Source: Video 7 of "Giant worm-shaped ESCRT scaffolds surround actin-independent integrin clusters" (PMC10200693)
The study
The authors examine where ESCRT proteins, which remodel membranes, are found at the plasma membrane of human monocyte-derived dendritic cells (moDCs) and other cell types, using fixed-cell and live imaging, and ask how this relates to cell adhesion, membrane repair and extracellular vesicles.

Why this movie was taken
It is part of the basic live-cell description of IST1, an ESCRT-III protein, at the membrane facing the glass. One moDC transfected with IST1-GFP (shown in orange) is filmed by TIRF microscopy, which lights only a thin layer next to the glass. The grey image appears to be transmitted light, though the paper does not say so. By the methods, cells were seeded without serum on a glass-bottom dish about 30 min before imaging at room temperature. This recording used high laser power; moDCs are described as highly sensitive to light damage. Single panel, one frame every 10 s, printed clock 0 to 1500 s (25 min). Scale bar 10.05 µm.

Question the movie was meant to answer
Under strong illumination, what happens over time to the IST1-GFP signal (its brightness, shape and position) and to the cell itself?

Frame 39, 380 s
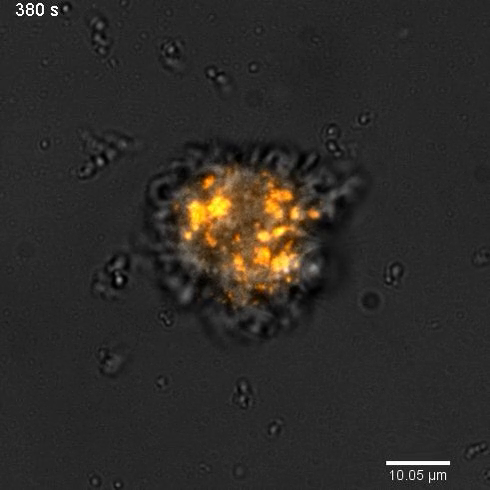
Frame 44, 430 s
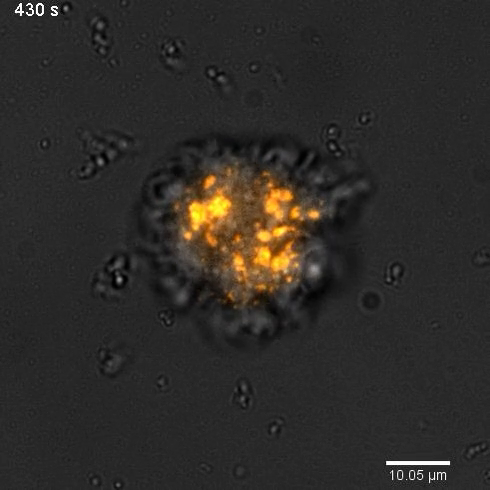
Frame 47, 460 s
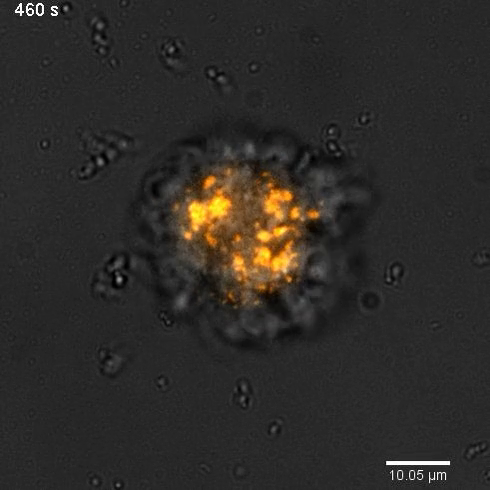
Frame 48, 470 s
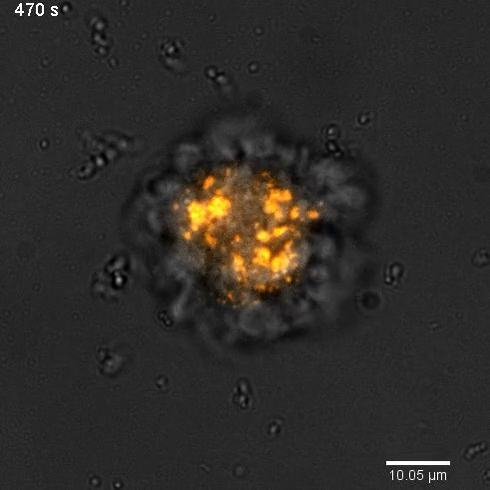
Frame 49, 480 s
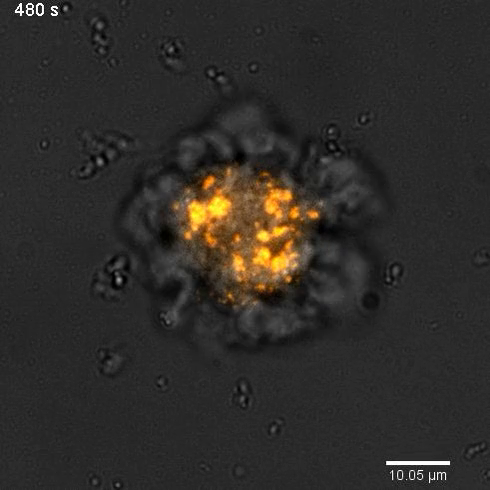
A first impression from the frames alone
Selective IST1 gain at the paired patches precedes blebbing. By about 380 s the paired patches are brighter than at 0-340 s, while most right-hand patches change little, and the margin only begins to creep outward from about 400 s. A common display gain cannot by itself produce a change confined to some sites, although clipping could exaggerate it. Inference: IST1 may be recruited early to existing ventral sites, for example by calcium entry or membrane stress, before the cell visibly fails. Closer apposition to the glass at that spot is the main alternative. If real, it qualifies the reading that strong light triggers no recruitment.

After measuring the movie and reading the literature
Two IST1 patches brighten more, cause unresolved
In one light-damaged immune cell, two neighbouring patches of the membrane-repair protein IST1 brighten more than other large patches before the cell blebs, but the movie's brightness was probably rescaled as the dye faded, so it cannot show whether more protein arrived.

What could not be tested comes first. Raw fluorescence, a membrane dye and a calcium or damage marker are missing, so arrival of more IST1 cannot be established. There is one cell and no second strong-light movie.

The relative brightening is real in the pixels. Red saturates in patch cores, so I used green minus blue. By frames 38-43 the paired patches stand at 1.33 and 1.32 times their start, first and second of 15 measurable patches. Three upper-right patches of similar starting brightness reach only 1.05-1.10, and unclipped rims agree. Fitting one monotone display change to the rest of the cell leaves the pair 15-16% high; a synthetic 20% gain was recovered as 17%.

The description needs narrowing. Four of the other 13 patches also gain at least 20%, and two of them exceed the mapping by as much as the pair. The pair's excess builds from about 100 s, rather than appearing near 380 s; the later step is partly shared and includes the first jump in margin motion at 370 s. It precedes overt blebbing at 470 s, while the cell's texture is already drifting.

Brightness was probably rescaled. The authors say the signal diminishes, likely by bleaching, yet displayed haze stays flat for over 100 frames while its noise rises about sevenfold. That rise is not evident during frames 11-40, so rescaling in the key window is inferred from the series as a whole. Bleach-correction methods of this type are described in print; the source passages I read do not mention one.

My first account, that nearby haze explains the gain, weakened on checking. The link is strong in frames 44-48 even without the pair (0.77), but not before: 0.25, p=0.41 in frames 26-34, and 0.42, p=0.15 in 38-43. The pair lies about two standard deviations above the haze fit. A noise test did not show slower fading near it. Unequal optics therefore remains most likely at about 50%, not shown; recruitment or retention is about 22%.

The other movies do not decide: in V5, 7 of 7 sites stay roughly flat but near the top of the colour scale; in V6, 3 of 3 patches decline unequally.

The source uses this movie to show persistence. Figures 1, 4, 10, S1 and S4 contain no live intensity trace. ESCRT recruitment to laser wounds is known. What is left is an unexplained relative difference among patches of one cell.

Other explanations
1. Local IST1 recruitment or slower loss at the pair: about 22%. For: top 2 of 15 gains; rank-breaking excess; excess over local haze. IST1-GFP goes to silica contact sites in these cells (Fig. 10D). Against: no absolute signal, no damage marker, 4 of 13 other patches gain at least 20%, and one cell.

2. Clipping, contrast stretch or colour-table nonlinearity: about 15%. For: clipped red, nonlinear colours. Against as the full cause: similar starting brightness but different gains; unclipped rims also diverge.

3. Real reshaping of patches or membrane without IST1 gain: about 8%. For: area above half maximum shrinks from 890 to 750 pixels as the peak rises, fitting compaction or sharpening. Against: background-subtracted flux over a dilated area still rises 1.35-1.47 in frames 40-43.

4. Focus, drift or overlay leakage: about 5%. Against; overlay removed by subtracting blue, but raw green shows a smaller gain for the left member (1.17) than green minus blue.

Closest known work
Nearest: PMC10200693 (opened; source): same cell, reporter and movie; IST1 at silica damage and persistence after light death. Left as new would be only an unequal relative brightening among 15 patches in one cell, of unresolved cause.
PMC6491720 (opened): focal laser injury gives CHMP4B puncta within 240 s; known damage-induced recruitment, but a defined wound and other cells.
PMC12798694 (opened): same lab, live IST1-GFP moDCs, possible phototoxic death; no early patch gain in passages read.
PMC8755444 (opened): ALG-2 and ESCRT-III at fungal damage; other injury.
PMC7871415 (opened): bleach correction by ratio, exponential or histogram matching; explains how such a display can arise, not proof that it was used here.
PMC9622947 (abstract only): ESCRT repair delays cell death.

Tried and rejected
Red intensity: clipped. Total intensity as absolute: not usable. Strict histogram matching: not established, upper percentiles rise. One monotone display curve as full cause: rejected with a synthetic control, except for clipping. Drift and focus: rejected. Gain confined to the pair: rejected, 4 of 13 others gain at least 20%. Sudden onset at 380 s: rejected. Haze link as full explanation before blebbing: not supported without the pair. Slower fading of haze near the pair: not supported by the noise test. Noise rise as proof of rescaling inside frames 11-40: not supported. V5 and V6 as matched controls: rejected.

